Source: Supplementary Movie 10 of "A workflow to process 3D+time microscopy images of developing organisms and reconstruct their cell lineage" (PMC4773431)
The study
The authors present BioEmergences, software that detects nuclei in 3D time-lapse images of live zebrafish, ascidian and sea urchin embryos and links them over time into cell lineages, and Mov-IT, an interface to view and correct the output.

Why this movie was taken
It shows how a user inspects automated tracking of one selected cell. It is a screen recording of Mov-IT, with a cursor and menu panel at left, so playback speed is not embryo time. Raw fluorescence appears as a grey single optical section or as a green-coloured volume rendering (display colours). Dots are computed nucleus centres: blue by default, yellow for the selected cell and cells to which tracking passes its label. The time step is printed at top (t62 in the first frame, t89 in the last). The species is not stated; the round embryo suggests sea urchin (Paracentrotus lividus), but this is unsure. Step length and scale are not given.

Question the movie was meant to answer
How does the automated lineage of the selected cell compare with the raw images, followed step by step?

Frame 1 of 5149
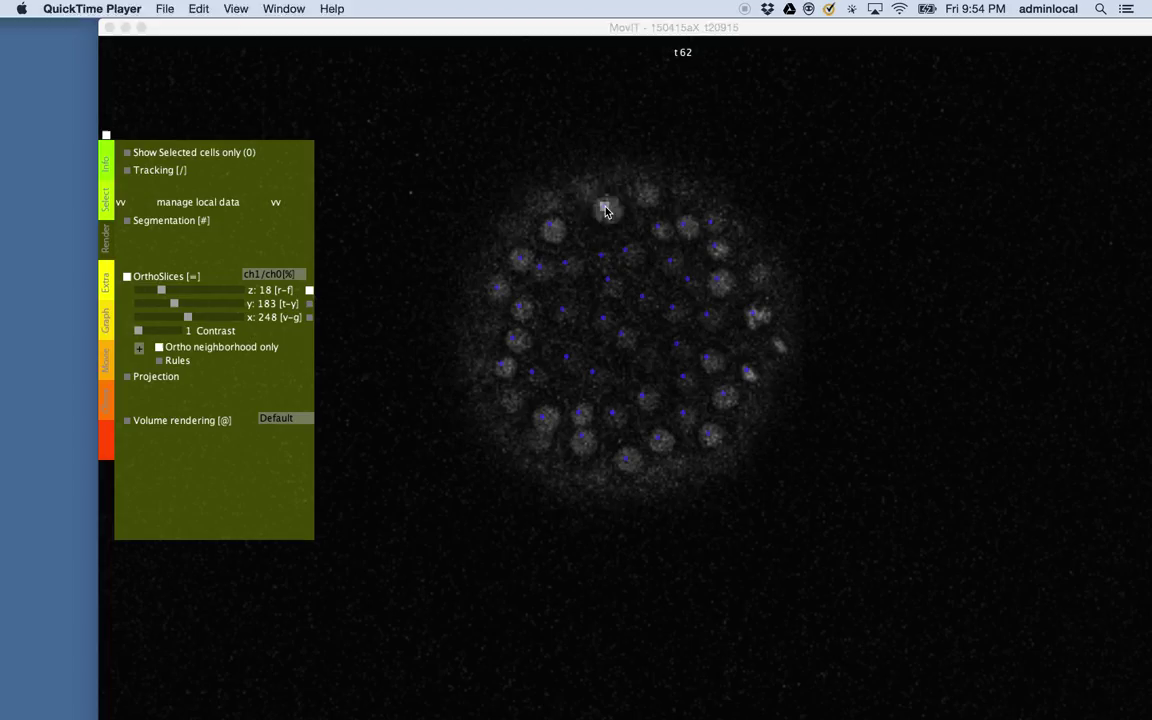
This is a live, cleaving embryo, almost certainly a sea urchin blastula: the same cluster of mitoses appears at this step in the study's membrane-labelled movie of a 32-cell embryo developing to a hatching blastula. Its cells divide repeatedly with little or no overall growth, so each round partitions the egg's cytoplasm into smaller cells. In sea urchins these cells form a single-layered epithelium around a fluid-filled blastocoel. The fluorescence marks nuclei, probably through a chromatin label, so it also reports the cell cycle: interphase nuclei are round and diffuse, while mitotic chromosomes are compact and bright. A lineage is built by following each nucleus and linking it to its two daughters at division, the step where chromatin changes shape fastest and tracking is most easily lost.

At t62 most cells are in interphase, their round nuclei ringing the section as expected for a cell layer cut through its curved wall. The dim nuclei and dots inside the ring probably belong to cells above or below this plane. Divisions are not fully synchronous. On one flank two short parallel bars, about 11 µm apart, are probably sister chromosome sets in late anaphase or telophase, and the ragged bright mass beside them is probably a cell in prometaphase. Only one bar carries a dot here, so its partner may be undetected or centred at another depth. The cursor rests on a large, round interphase nucleus at the embryo's edge, apparently the cell to be followed.

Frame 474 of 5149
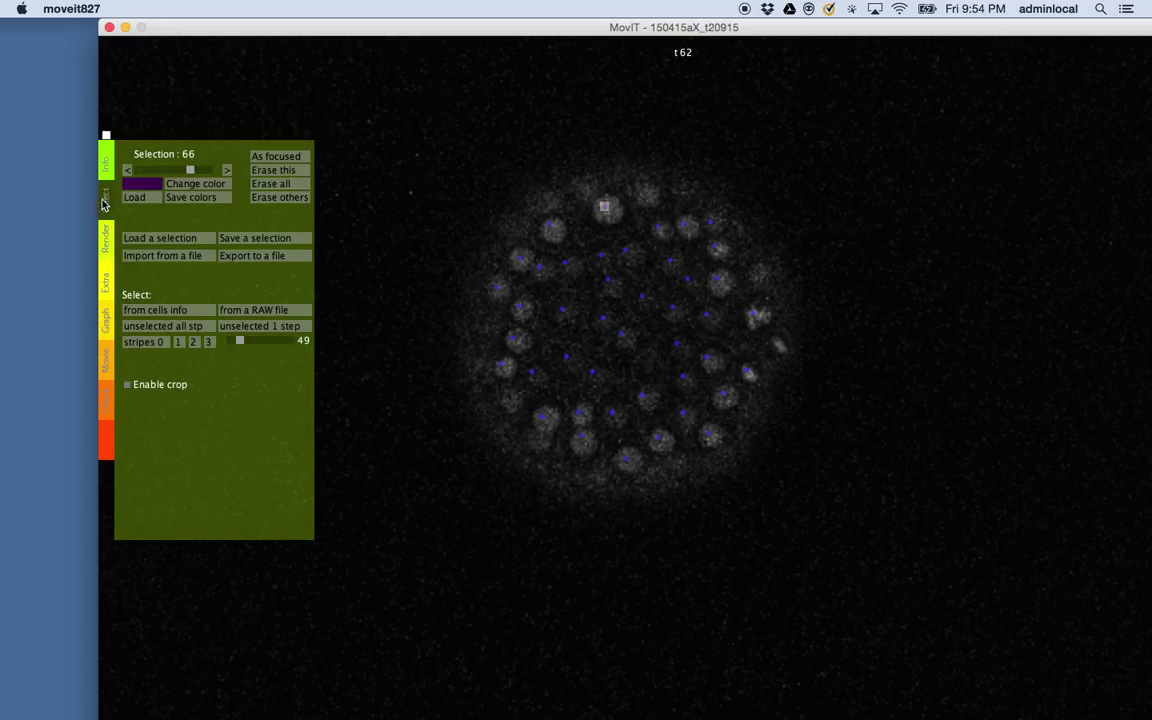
The embryo has not advanced: the time step stays at t62, and the nuclei and the condensed chromatin on one flank are the same image as before. The paired bars therefore cannot yet be confirmed as anaphase, because that needs a later step showing them move apart and re-form two round nuclei.

What has changed is that one cell in the embryo's outer layer is now the chosen founder, as the selected-cell count rises from 0 to 1 and a marker sits on its nucleus. This nucleus is round, diffuse and among the larger ones in the section, so the cell is in interphase. It may be late in interphase, since nuclei generally swell as they import protein and replicate DNA, but the optical section may simply cut it near its middle. Starting from one undivided nucleus gives a clear test: any later labelled cells should be its descendants, if the links are right.

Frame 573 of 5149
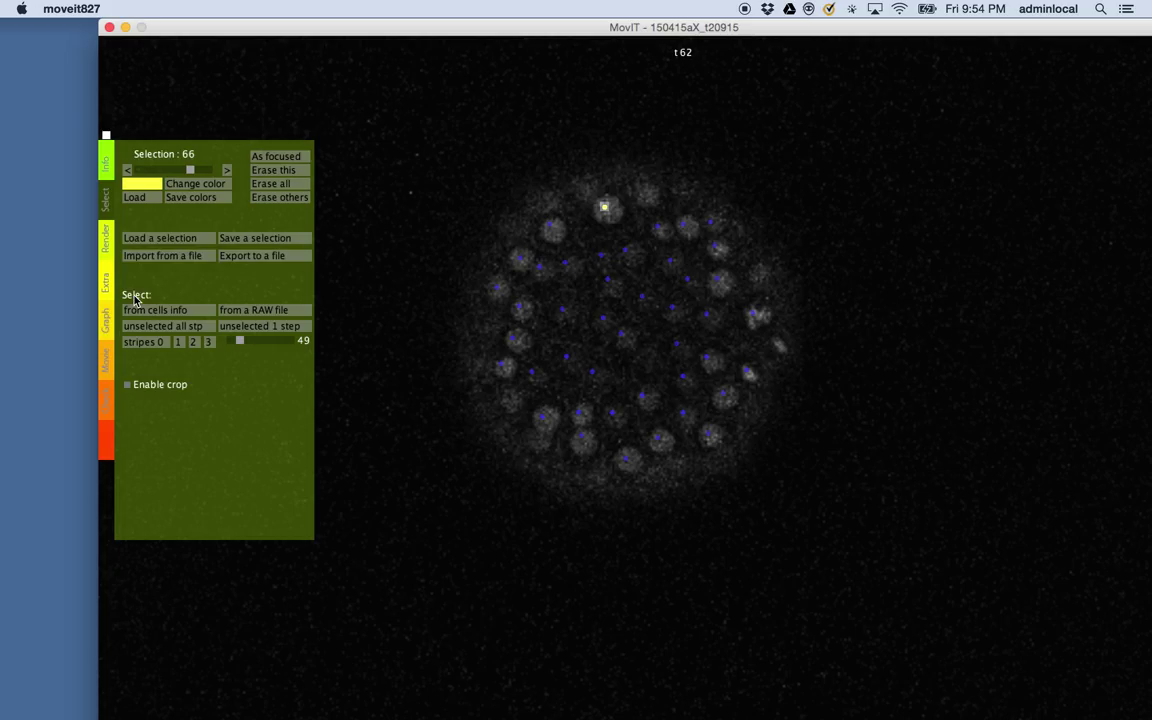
The embryo is still held at t62, with every nucleus and the condensed chromatin on one flank unchanged, so no cell has moved, grown or progressed through its cycle. The founder cell stands out more only because the user gave its computed marker a new display colour. Its own chromatin signal is the same round, diffuse interphase pattern, so the change does not report chromatin condensation, gene expression or a new fate.

What the label stands for is descent. If tracking is right, it should stay on this one nucleus through interphase and pass to exactly two daughters when the chromosomes separate. The neighbouring interphase nuclei in the same layer look much alike, so shape alone could not identify this cell later. Its identity will depend on the links between successive time steps, which this frozen image cannot yet test.

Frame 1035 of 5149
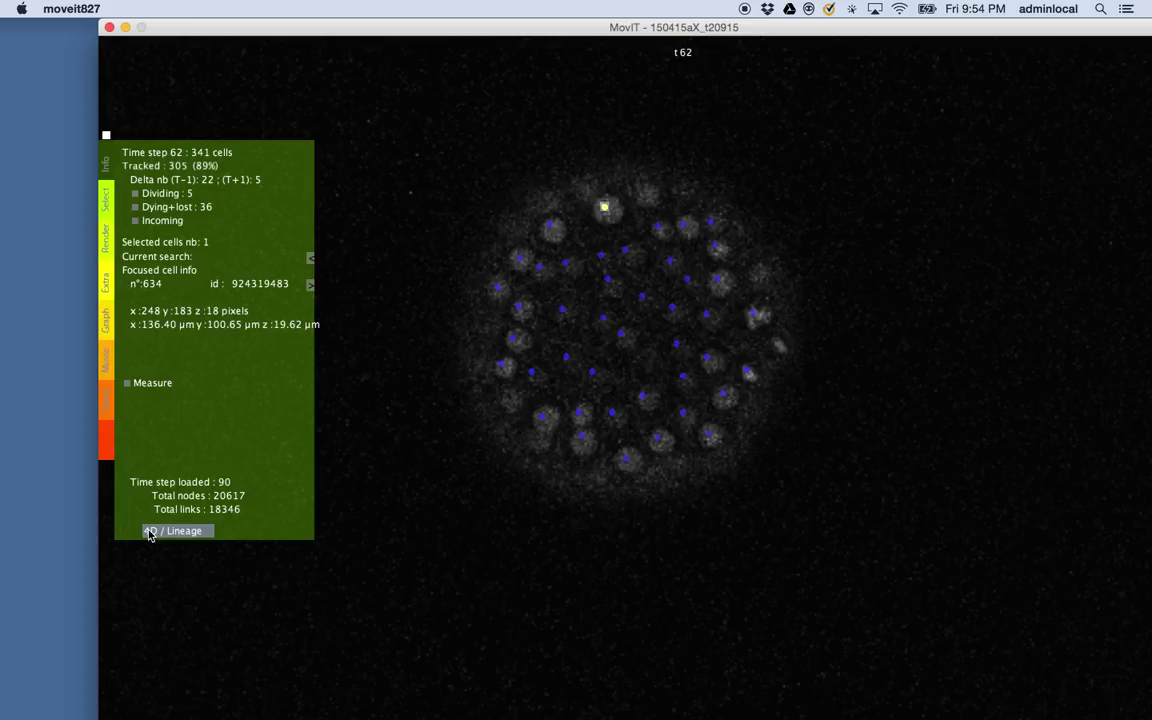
The embryo is still at t62, with every nucleus and the condensed chromatin on one flank unchanged. What is new is a census: 341 detected cells, between the 256 and 512 expected after eight and nine complete rounds of cleavage. That fits a blastula whose cells no longer divide in step, as does the count of only 5 dividing cells, though missed or false nuclei could shift these numbers.

Tracking follows 305 cells (89%); the other 36 are listed as "dying+lost". One cell in ten dying at once is unlikely in an embryo with such intact, round nuclei, so most are probably broken links, from dim deep nuclei or chromatin changing shape in mitosis.

The founder's label has been propagated forward to t89, so its predicted descendants are now defined. Only one cell is selected at t62, as expected before it divides. Whether its later labels sit on real daughter nuclei remains untested.

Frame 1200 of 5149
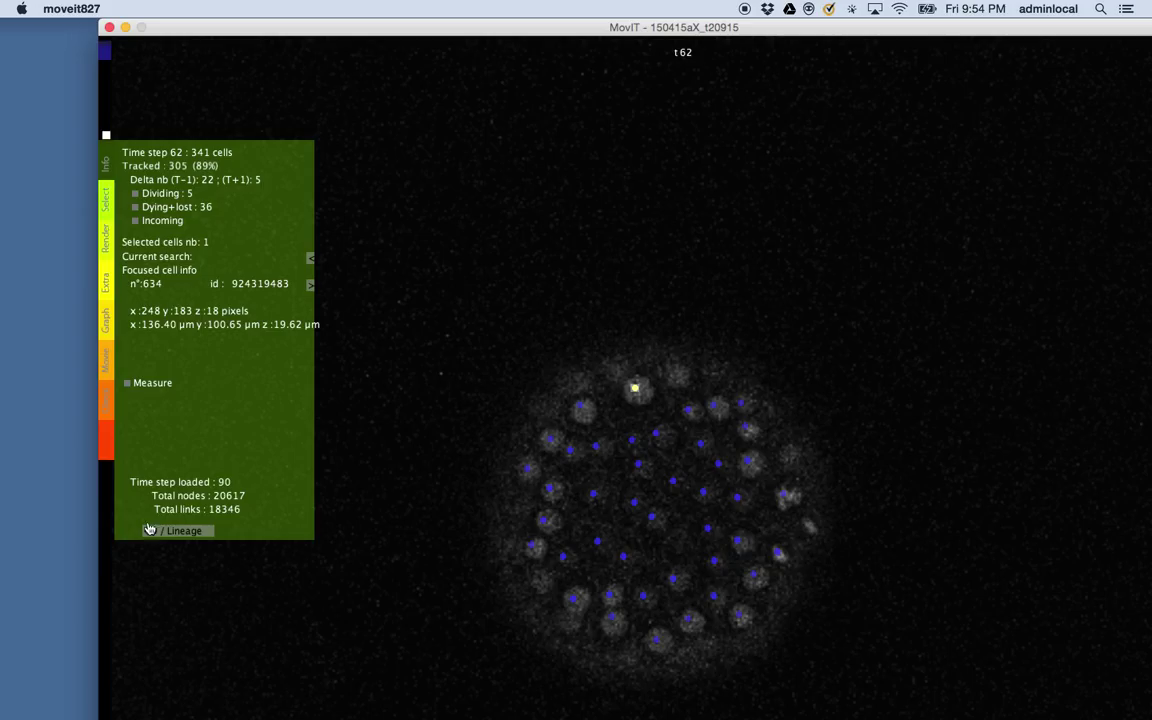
The tracking now makes a specific claim about the founder: its lineage, displayed briefly in this interval, is one unbranched line from about t62 to the end of the data near t89. It therefore records no division, and the cell's lifetime is listed as unknown. This changes my earlier expectation that the label would pass to two daughters within this window.

One reading is that the founder stays in a long interphase. Cell cycles in sea urchin blastulae lengthen as cleavage slows, but without the step length I cannot say whether 27 steps is long for one cycle. The alternative is a missed division, with the track following only one daughter. The raw images can separate these: a real division should show chromatin condensing and then splitting into two nuclei.

The embryo itself has not progressed. It is still t62, with the same interphase nuclei and condensed chromatin; its displacement is the user shifting the view.

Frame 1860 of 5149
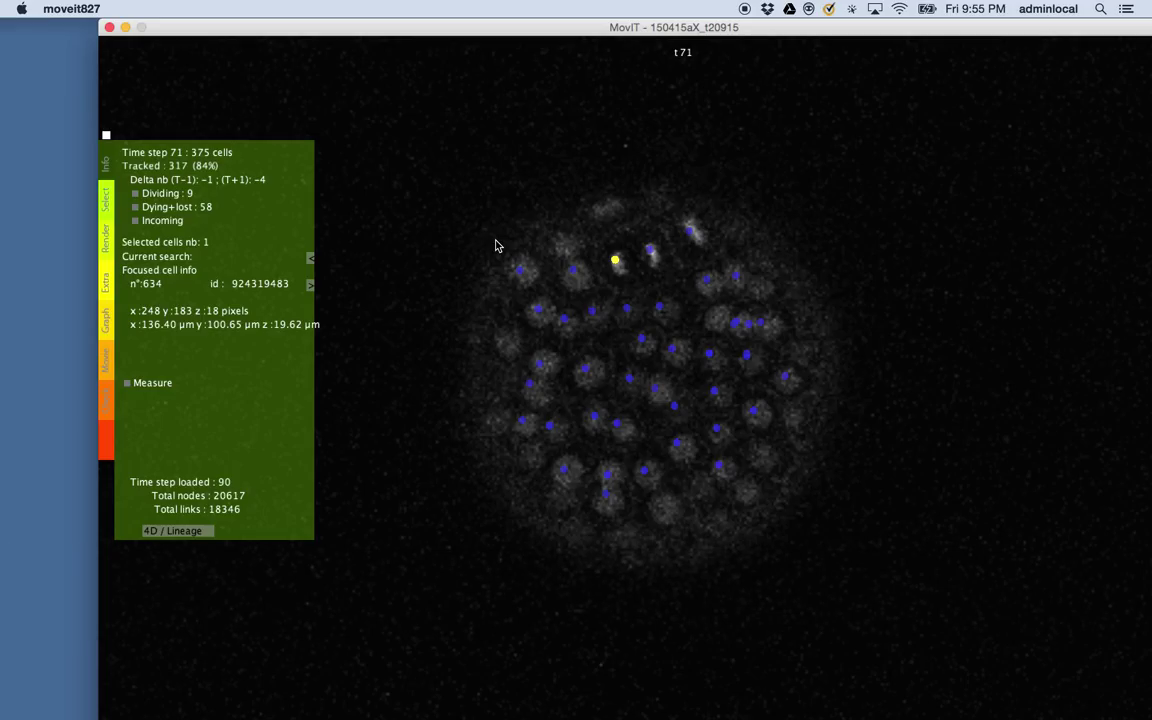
The founder cell divides. Its nucleus stays round and diffuse through t67, becomes smaller and brighter at t68 as chromatin condenses, and is a ragged mass at t69, probably prometaphase with the chromosomes freed from the nuclear envelope. By t70 they form a compact bar, probably a metaphase plate seen edge-on, and by t71 two bars lie about 8 µm apart, as expected in anaphase, when cohesin cleavage lets spindle microtubules pull sister chromatids apart. The plate points roughly toward the embryo's centre and the sisters separate along its surface, so the spindle lies in the plane of the layer, which would keep both daughters in the epithelium.

This rules out my long-interphase reading and supports a missed division. Both chromosome sets are detected, but only one carries the founder's label and the selected count stays at 1, so the error is in linking.

Across the embryo division is asynchronous: the flank's ragged mass becomes a plate at t63–t64 and two bodies by t66, while the earlier paired bars give way to round nuclei at t63, as expected after telophase. Detected cells reach 375 at t71 from 341, but dip to 334 at t64 and 343 at t68, so errors blur the rise. "Dying+lost" goes from 36 to 58, and given the broken link just seen, many are probably tracking failures.

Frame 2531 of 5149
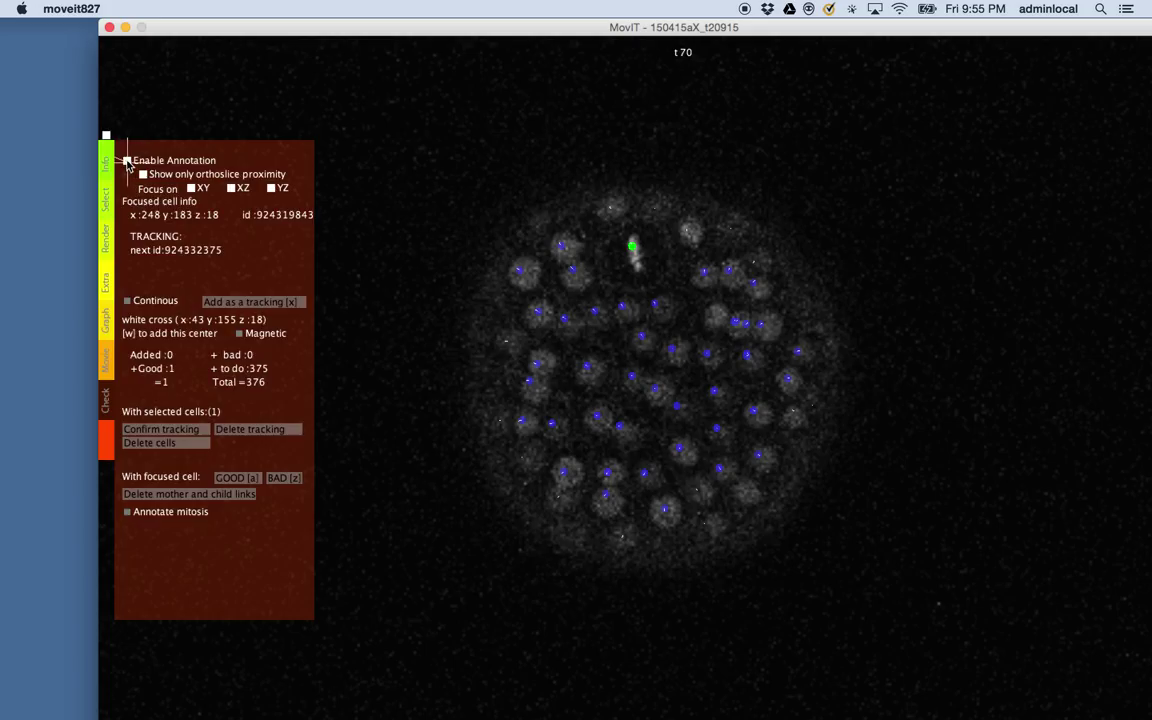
The founder has not progressed further: the view steps back from t71 to t70, so its two separating chromosome sets are again one compact bar. At t70 the sister chromatids are still joined in a single plate, and one step later they are apart. This brackets anaphase onset within one step, so a link to only one daughter is easily made.

The user picks out the unlabelled sister set at t71, then the mother's plate at t70, and a message reports links being added. This probably restores the missing mother-daughter link, and the mother's changed marker probably reflects that edit, not a change in the cell.

Read in embryo order, a nearby cell goes from a rounded nucleus at t70 to a bright, narrow bar at t71, probably chromosomes congressing to metaphase. It is thus slightly behind the founder. Detected cells drop from 376 to 375 despite the founder's division, so the count is too error-prone to measure cleavage at single steps.

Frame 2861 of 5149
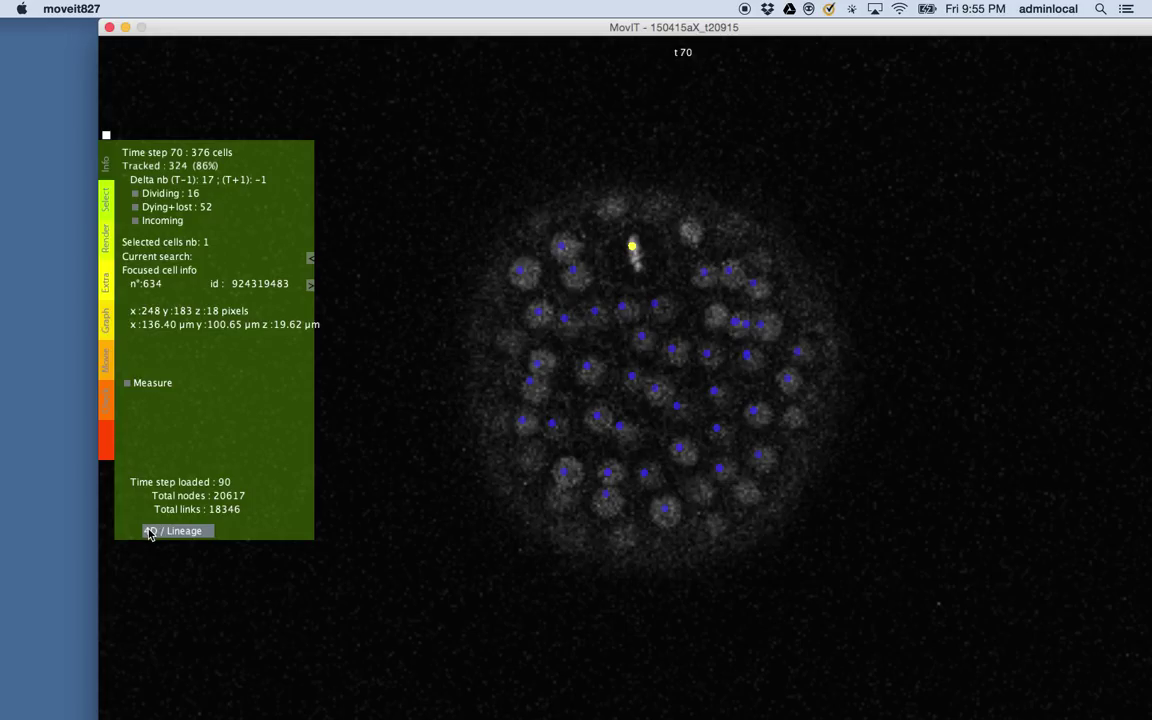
The founder remains in metaphase at t70, with its chromosomes still in one compact plate. Its marker reverts to the selected-cell display when annotation closes, confirming that the earlier change was an editing state. The census shows what the edit did: cells listed as dividing at t70 numbered 15 before it and 16 now, with the same 376 cells, so the founder has been added to the dividing class. The label is propagated forward again to t89. One selected cell is still correct here, because the sister chromatids have not yet separated; the repair must be judged by whether both chromosome sets carry the label at t71.

The founder is dividing among others. Sixteen dividing cells against 5 of 341 at t62 suggests that division is more frequent at this step, though false splits could contribute. If each yields two daughters, the 324 tracked cells should give 340 linked cells at t71. Since 375 are expected there, about 35 would have no recorded mother, alongside 52 "dying+lost" at t70. New nuclei arise by division, so this mismatch points mainly to broken links and detection errors rather than widespread death.

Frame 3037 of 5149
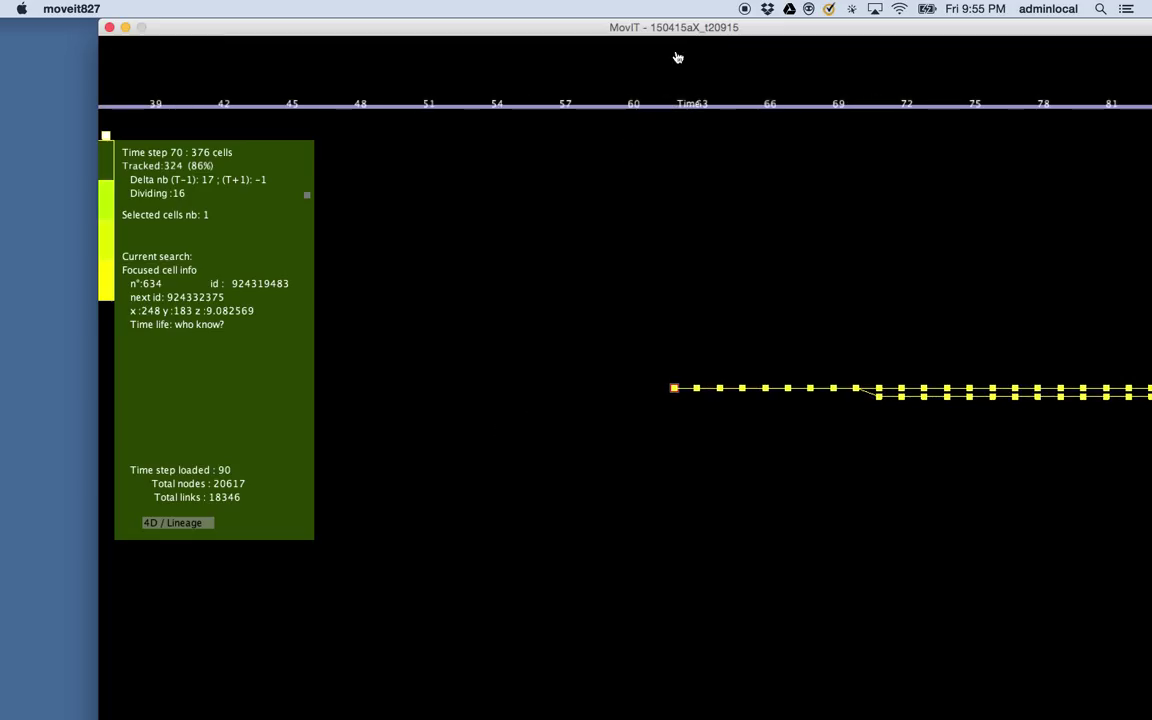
The founder's lineage now matches its biology: one mother cell gives two daughters. Its tree runs as a single line from t62 to t70, then forks to two nuclei at t71, the same step at which the raw images showed the metaphase plate become two separated chromosome sets. This confirms that the manual edit restored the missing mother-daughter link, and that the earlier unbranched tree came from a tracking error rather than a long interphase.

Both branches continue to about the end of the data without forking, so neither daughter is recorded as dividing, dying or being lost. If correct, each daughter's cycle lasts at least about 18 steps, but a second missed division would look the same, so the raw nuclei must be checked. The tree's start at t62 marks where selection began, not the founder's birth, so its full cycle length remains unknown. The embryo itself is not shown here.

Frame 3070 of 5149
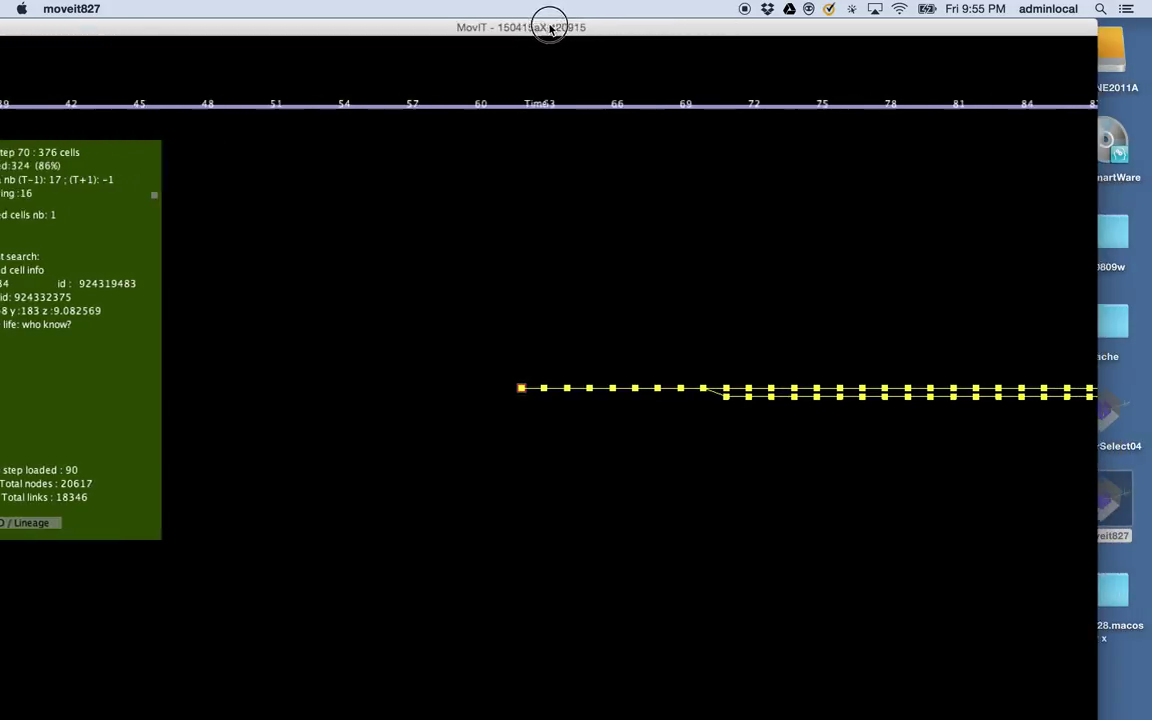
The founder's family did not change here: the tree slid along only because the user dragged the window, and the census is still that of t70. The extra stretch now in view shows both daughter lines running side by side from t71 to about t87, with a detected nucleus at every step and no fork. This agrees with two daughters staying in one cell cycle; the last two steps simply lie outside this view.

The totals put this repaired division in context. With 20,617 detected nuclei and 18,346 links, and if tracks never merge, the record falls into about 2,270 separate trees. A complete lineage would need no more trees than the embryo had cells at the first step, far fewer than that. Most are therefore probably fragments or false detections, so an unforked branch is weak evidence that a daughter did not divide.

